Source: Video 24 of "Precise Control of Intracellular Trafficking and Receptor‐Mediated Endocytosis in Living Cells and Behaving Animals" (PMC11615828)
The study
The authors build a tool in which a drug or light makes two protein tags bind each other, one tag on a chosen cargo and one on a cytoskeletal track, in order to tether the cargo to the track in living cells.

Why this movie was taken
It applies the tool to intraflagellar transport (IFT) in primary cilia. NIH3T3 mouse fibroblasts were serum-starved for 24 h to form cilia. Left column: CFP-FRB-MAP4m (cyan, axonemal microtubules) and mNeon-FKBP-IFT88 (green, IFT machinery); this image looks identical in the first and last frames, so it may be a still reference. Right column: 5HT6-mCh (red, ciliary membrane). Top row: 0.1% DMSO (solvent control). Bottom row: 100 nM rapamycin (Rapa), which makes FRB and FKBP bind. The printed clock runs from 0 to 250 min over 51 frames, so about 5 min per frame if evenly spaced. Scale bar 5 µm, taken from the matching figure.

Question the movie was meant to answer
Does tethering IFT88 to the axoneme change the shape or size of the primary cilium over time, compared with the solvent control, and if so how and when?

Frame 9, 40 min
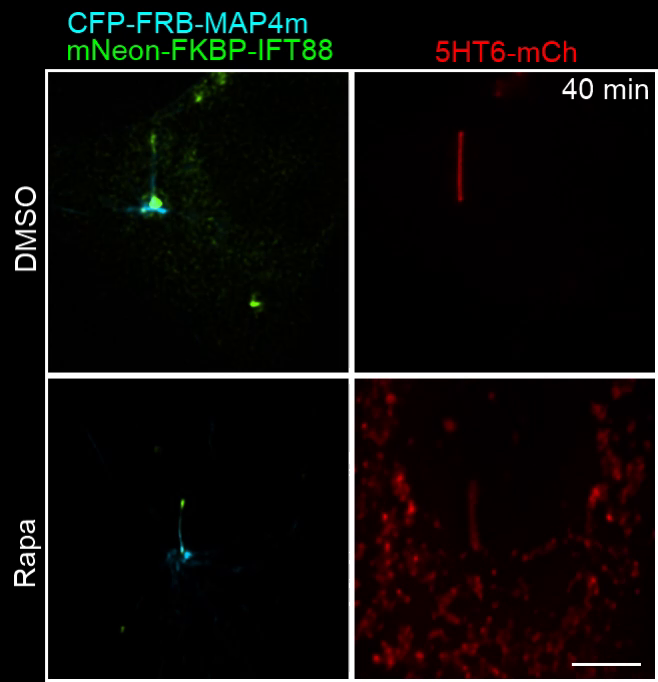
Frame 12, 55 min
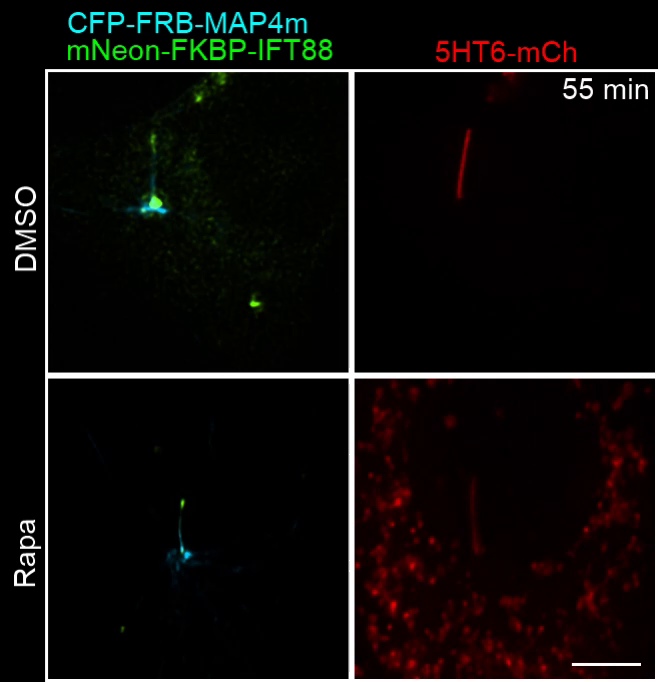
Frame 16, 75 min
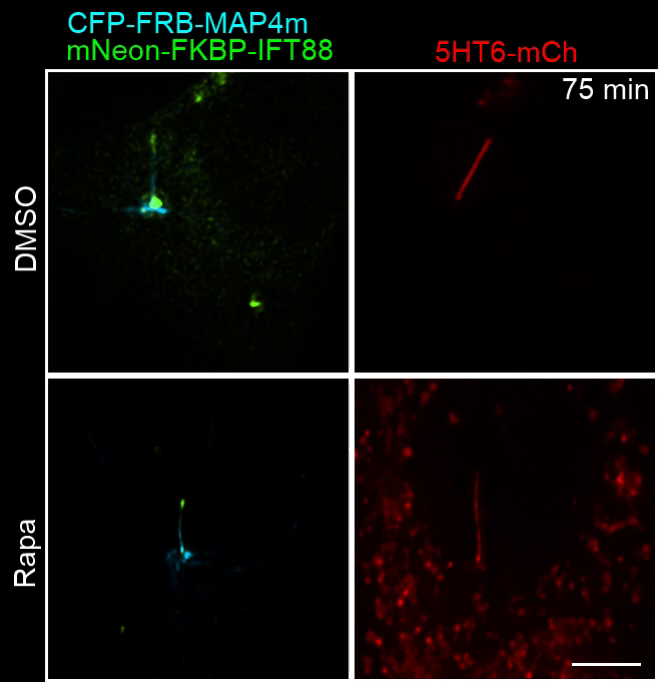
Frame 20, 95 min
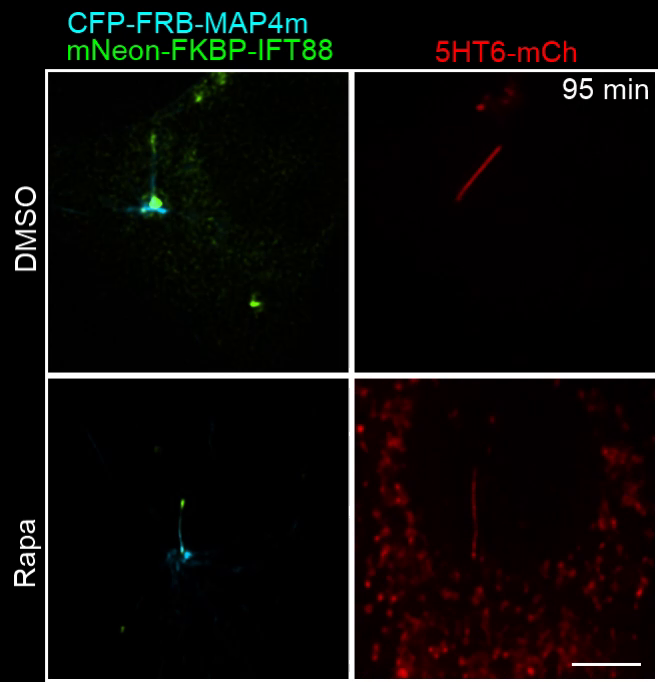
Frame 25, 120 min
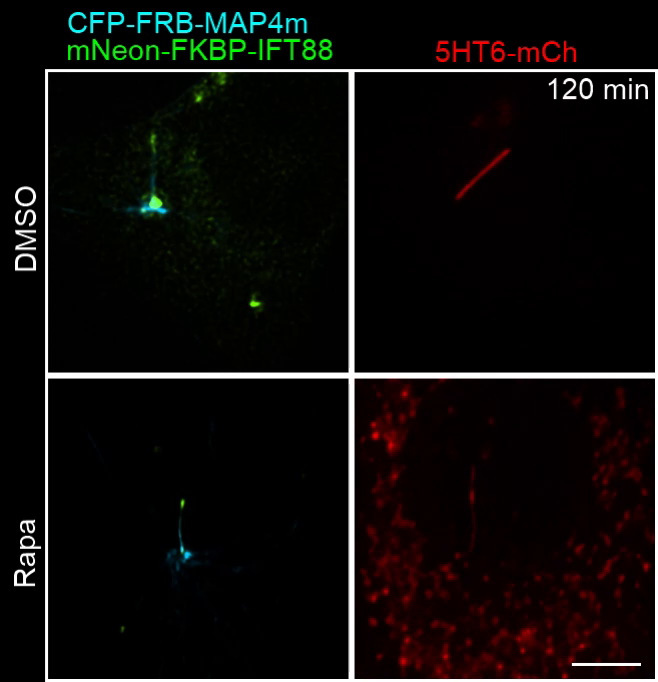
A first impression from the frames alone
The proximal length that vanishes matches the length gained earlier, and the surviving thread matches the starting cilium. The frames show 5HT6-labelled membrane of about 4 µm at the start, about 6.5 µm by 75-95 min, and a thread of about 3.5-4 µm after 150 min. The roughly 2.5-3 µm lost after 140 min is therefore close to what was gained after 30 min, and the distal part persists. The notes treat the gain and the loss as separate events. I infer they could be one reversible event: a proximal stretch enters and then leaves the focal plane, or a temporary membrane extension forms at the base and is withdrawn. Either would mean the late change need not be axoneme disassembly.

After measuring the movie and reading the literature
Stretched cilium fades at base, tip remains
In one cell whose cilium transport machinery was tethered, the cilium became about 1.6-1.75 times longer, then its lower half dimmed and vanished while its outer half stayed visible; the similar lengths gained and lost are a rough match in a single cilium, not evidence for one reversible event.

Only one rapamycin cilium and one DMSO cilium could be measured, without a live axoneme marker or z-stack, so cause cannot be tested. The first reader saw the rapamycin cilium grow from 4 to 6.5 µm and then lose about as much proximally, leaving a thread like the original. The sequence is real in 1 of 1 rapamycin cilium and absent in 1 of 1 DMSO. Length is 4.0 µm for 25 min, 5.1 at 40, 6.1 at 60 and 6.3-7.1 for most of 65-120 min. From 155 min to the end the distal thread exceeds every lateral control while the stretch nearest the base is at background.

The equality is softer. The remnant measures 3.3-4.9 µm at modest thresholds and breaks into beads at a strict one. 'Loss equals gain' and 'remnant equals start' are one statement, so this is one rough match.

The single-event explanations are weakly supported. A hidden proximal stretch at the start is unlikely: the reference still has IFT88 at the tip and IFT88 with MAP4m at the base, and the 0 min red line runs between them. Defocus widens the line elsewhere in this movie, but between 80 and 130 min the proximal part falls from about 55 to 14 at constant width while the distal part stays bright. Withdrawal explains only part: length falls about 1 µm between 120 and 140 min, after most of the dimming. From 135 min the distal half dims too and proximal width rises, so focus or withdrawal may contribute to the final step. At that time one bead leaves the thread sideways and the base bead drifts off.

The better reading is a drawn-out membrane that loses receptor proximally and then parts. Parting and thinning are inferred. I tested whether the moving cell body pulls it: base and cytoplasm move together at 35-65 min, but frame-to-frame correlation is weak and they diverge later, so I lowered that idea. Loss of 5HT6 need not mean axoneme disassembly, as the reader warned, but the length match adds nothing to that.

The paper reports extension then collapse, shows the beads and faint distal thread in Fig 4d, and excludes unconnected pieces from Fig 4e, where mean extension peaks near 1.28 and is not starred. Partial shedding is known from PMC6699714, fragment release from PMC12324684, and induced elongation or fission in NIH3T3 from PMC8789910. What is left is the proximal-first order and the lasting remnant, in one cilium.

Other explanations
1. Proximal stretch enters and leaves focus: about 10% for gain plus loss as one event. For: soft frames at 15-30 and 40-60 min; widening and dimming of both halves after 135 min. Against: base meets basal markers at time 0; gain runs through sharp and soft frames; the dimming of 80-130 min has no widening; endosome sharpness 0.13-0.19 with only a slow dip near 110-165 min, though endosomes may lie at another depth. 
2. Temporary extension at the base, withdrawn: about 15%, raised because length falls from 6.9 to 5.9 µm at 120-140 min. Against: most dimming comes earlier at 6.3-6.9 µm, and 1 µm is well short of the whole loss. 5HT6 is mobile, so the site of insertion cannot be seen. 
3. 5HT6 lost proximally with axoneme intact: about 25%, overlapping the best reading; untestable here. The reader's caution that late loss need not be axoneme disassembly stands on this ground, not on the length match. 
4. Bleaching or display scaling: under 5%; DMSO signal fairly steady, rapamycin panel percentiles flat, though the panel could have been rescaled.

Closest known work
Nearest: PMC6699714 (passages opened): live IMCD3 cilia lost mainly by shedding, with partial shedding at intermediate sites and tubulin in fragments. Same: part of a cilium separates. Different: serum trigger, seconds to a minute, not preceded by extension in what I read. 
PMC12324684 (passages opened): CCDC66 loss gives length fluctuation, vesicles and fragments over 500 nm. Different trigger; proximal dimming not described in what I read. 
PMC8789910 (passages opened): rapamycin-recruited enzymes in NIH3T3 with 5HT6 marker; PIP2 loss doubles some cilia in 3 h, PIP2 gain causes tip fission. Same cell, marker and time scale; two separate treatments. 
PMC11724091 (abstract only): ectocytosis and shortening in BBSome-deficient cells. 
PMC11615828 (source, opened): extension then collapse. 
Left as new: only the proximal-before-distal order and the remnant staying over 90 min, in 1 cilium.

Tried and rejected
Automatic tracing joined the base to endosomes; lengths re-measured. The displaced-end control for the tip-to-base path failed: the paths rerouted onto the same thread, so path continuity is judged from images only. The pulling idea was tested and weakened. Nuclear shadow was unstable as a reference; left, right and bottom cytoplasm move differently, so which end gained length is not settled. Remnant measurement fails in the first frames because its fixed seed rows lie beyond the 0 min tip. Its 70-130 min lengths stop at row 171 and were not used. First DMSO measurement caught the clock text, redone. DMSO never goes soft, so it is no positive control for defocus; the rapamycin soft frames are. Searches found no paper with the length match, which is weak evidence.

